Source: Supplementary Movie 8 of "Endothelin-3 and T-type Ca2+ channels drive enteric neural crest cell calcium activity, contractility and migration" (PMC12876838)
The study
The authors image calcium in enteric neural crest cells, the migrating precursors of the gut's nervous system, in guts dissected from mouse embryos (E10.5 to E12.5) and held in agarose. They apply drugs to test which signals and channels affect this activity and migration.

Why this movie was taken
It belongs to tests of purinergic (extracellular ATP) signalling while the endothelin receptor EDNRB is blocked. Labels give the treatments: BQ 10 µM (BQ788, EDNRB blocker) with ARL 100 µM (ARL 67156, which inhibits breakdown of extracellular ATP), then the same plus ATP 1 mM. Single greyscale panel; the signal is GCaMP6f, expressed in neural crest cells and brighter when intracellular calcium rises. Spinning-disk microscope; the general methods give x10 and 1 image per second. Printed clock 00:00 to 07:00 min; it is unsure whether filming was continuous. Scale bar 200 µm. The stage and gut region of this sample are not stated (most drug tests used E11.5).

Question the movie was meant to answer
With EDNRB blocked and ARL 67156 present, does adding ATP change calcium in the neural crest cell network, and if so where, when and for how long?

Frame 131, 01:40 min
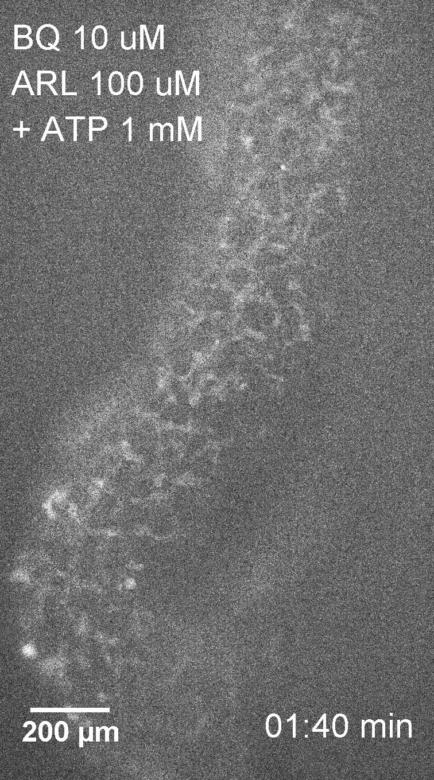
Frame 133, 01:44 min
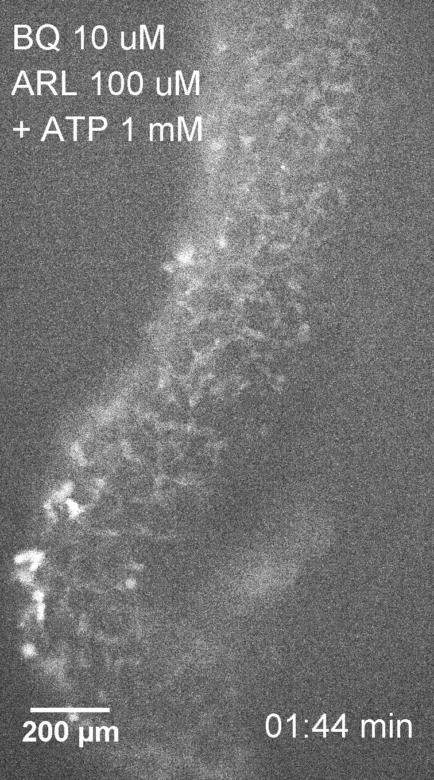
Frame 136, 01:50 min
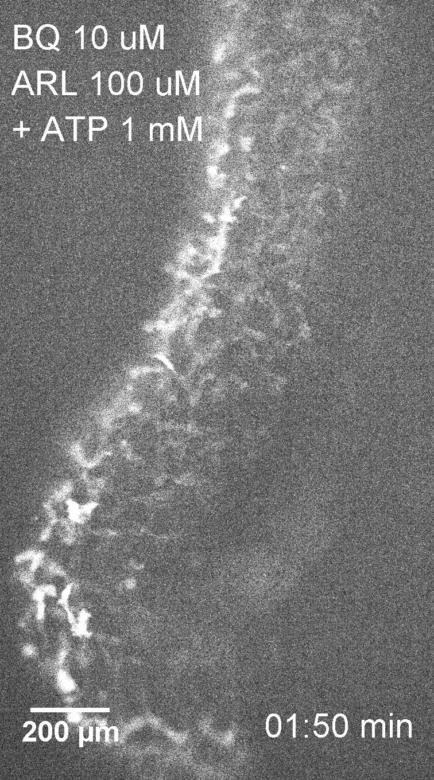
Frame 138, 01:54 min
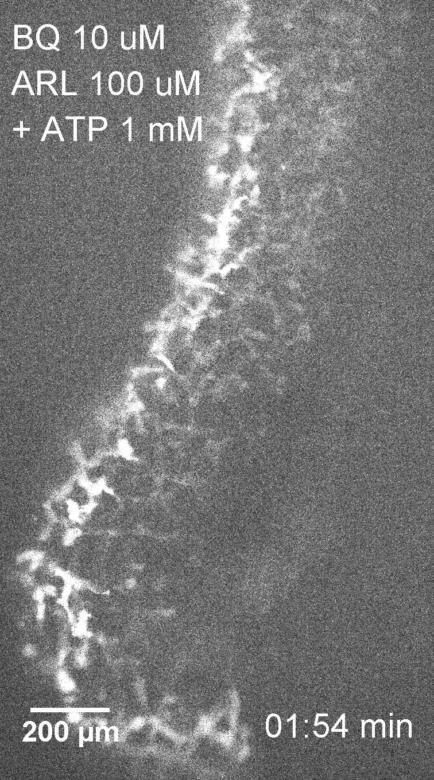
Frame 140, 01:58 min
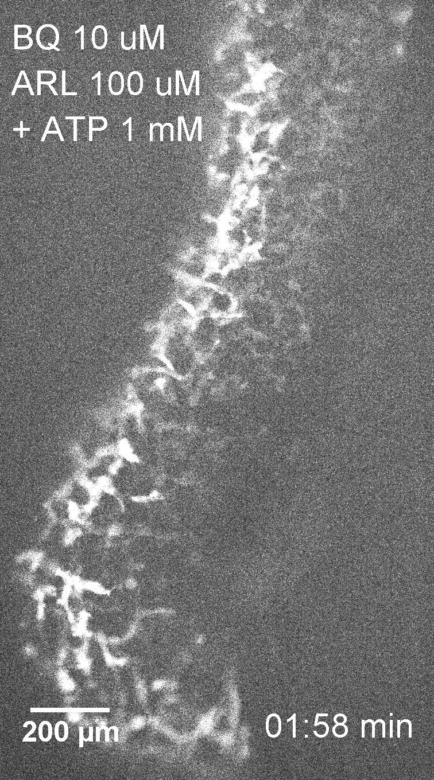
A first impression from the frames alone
A front crosses the neural crest network at nearly constant speed (about 9 µm/s) while some cells fire before nearer neighbours. Seen: the flank lights almost together, then activation crosses about 300 µm between 01:44 and 02:14 without clear slowing. Some cells fire ahead of dim links behind them (branched cell at 02:04, isolated elongated cell at 02:18-02:20). Established: one-sided diffusion should slow as the square root of time, whereas relay gives constant speed but should not skip cells. Inference: neither simple model fits both features. One option is a hybrid, with bath ATP priming cells and ATP-induced ATP release, protected by ARL 67156, regenerating the front. A bath concentration still ramping up during mixing could also straighten a diffusion curve, and with a micromolar threshold 300 µm in 30 s is physically plausible.

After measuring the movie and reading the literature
Added ATP probably soaks in from gut edges
When ATP is added to the dish, a wave of calcium crosses this gut's neural crest cells at about 9 micrometres per second, and it can be explained by the drug soaking in, although cells passing the signal on was not tested.

No movie contains the tests that would settle the cause: tracer, apyrase, release or gap-junction blockers, or ATP without ARL. What follows is timing in one gut.

With the endothelin receptor blocked and ATP breakdown inhibited, adding ATP makes the neural crest network light up once and go dark. The first reader saw a constant-speed front from one flank with cells jumping ahead, and suggested bath ATP helped by a relay of released ATP.

The front is real. Across 280 timed peaks, onset climbs from about 104 s at the convex flank to about 131 s at 240-320 µm; 141 peaks in the middle of the gut give 9.4 µm/s. Whether it slows is undecided. Window speeds fall from 11.3 to 5.9 µm/s, but intervals just touch, and only one of five segments clearly slows. A straight line and diffusion from a source outside the gut fit equally well. So the reader's argument that simple diffusion fails does not hold, but neither does a proof of diffusion.

At the top of the field the front is not one-sided: 9 of 11 right-edge peaks precede the interior median, with dark tissue between at frames 140-143. That cut was chosen after seeing the map, and the three middle segments show no such second edge. An out-of-focus structure also brightens with the flank. Of 24 peaks that skip ahead of flank-side neighbours, 8 lie near that upper right edge and 16 do not; isolated early peaks are no more common than chance (12 against 18).

In Movie 3, endothelin-3 without ARL fills one E12.5 gut from both edges, middle last (26, 70 and 42 s). Movie 5 shows only a weak trend. This shows how a bath drug arrives; it does not rule out relay afterwards.

The Methods fit: guts lie in agarose, and drugs are added far away and mixed. Background dims at 01:26-01:30, probably the addition, about 10 s before the first response. From that start, diffusion gives a threshold of 0.2-1 µM if ATP moves at 400-500 µm²/s, but an implausibly low one at 200, so the margin is not wide.

The paper shows the network-wide rise (Fig. S14d), not its order; in peer review the authors cite it when discussing network connectivity. Passive ATP diffusion at 9.3 µm/s is reported in astrocytes. Delivery is the likeliest account, about 75%; regenerative release remains open and unneeded.

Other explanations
(a) Hybrid: bath ATP plus ATP-induced ATP release protected by ARL (first reader). About 15%. For: linear fit is as good as diffusion; 9 µm/s is reachable by relay; short-range residual correlation; diffusion alone needs fairly fast D. Against: not needed by the timing; a second ligand without ARL also fills edge-in (one sample). Untested.

(b) Pure relay from the flank. About 3%. Against: early upper right edge across a dark gap (9 of 11 before the interior median, post hoc cut) and the early out-of-focus structure, though connections outside the focal plane cannot be seen.

(c) Focus or motion artefact. About 2%. Against: drift at most 2 px, single peaks rise and recover with a median width of 22 s. Out-of-focus haze does contaminate the earliest flank signal in raw images.

(d) Graded sensitivity across the gut under uniform ATP. About 5%. The paper reports more spontaneous activity at the antimesenteric border, and the three middle segments would fit. Against: the early far edge at the top of this field.

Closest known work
Nearest: PMC5640625 (astrocyte calcium waves; opened, passages read): distal wave 9.3 ± 1.6 µm/s, attributed to passive extracellular ATP diffusion rather than regenerative release. Same: ATP, near-identical speed, same question. Differs: cultured astrocytes, cell-released ATP, pharmacology and scratch tests done. Left as new: only the order and speed of a bath-ATP response in one embryonic gut.

PMC12876838 (source; opened): same movie and network-spanning rise; no front or delivery analysis.

PMC9586480 (plants; opened, passages read): calcium waves starting at 7.5-11.8 µm/s and slowing, explained by a diffusing agonist. Different organism and ligand.

PMC11363105 (opened, passages read): same reporter, drugs added directly to the dish; no agonist front in those passages. It cites Hao et al. 2017 on spontaneous ENS calcium waves, not opened.

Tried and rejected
Whole-pixel onset map: flank contaminated by haze, replaced by high-passed peaks. Square root from the flank with t0 fixed at 86 s: AIC 788.4, it ignores the gel path. Model choice: on synthetic data the true one of linear/offset diffusion is recovered in 163 and 152 of 200 runs, but the real bootstrap difference spans zero, so shape decides nothing. Leader test: 12, below the null 13-23; this rules out excess skipping but also shows locally coherent timing, which double-counted cells or local coupling could give. EDTA + EDN3 as a control in dissociated cells: right edge earliest (644 s v 700-740 s elsewhere, n=142, Spearman -0.33), but the bins overlap widely and are flat away from the edge, so it adds little. A tendency for drift to mark drug addition was dropped: drift had already begun by about frame 121.

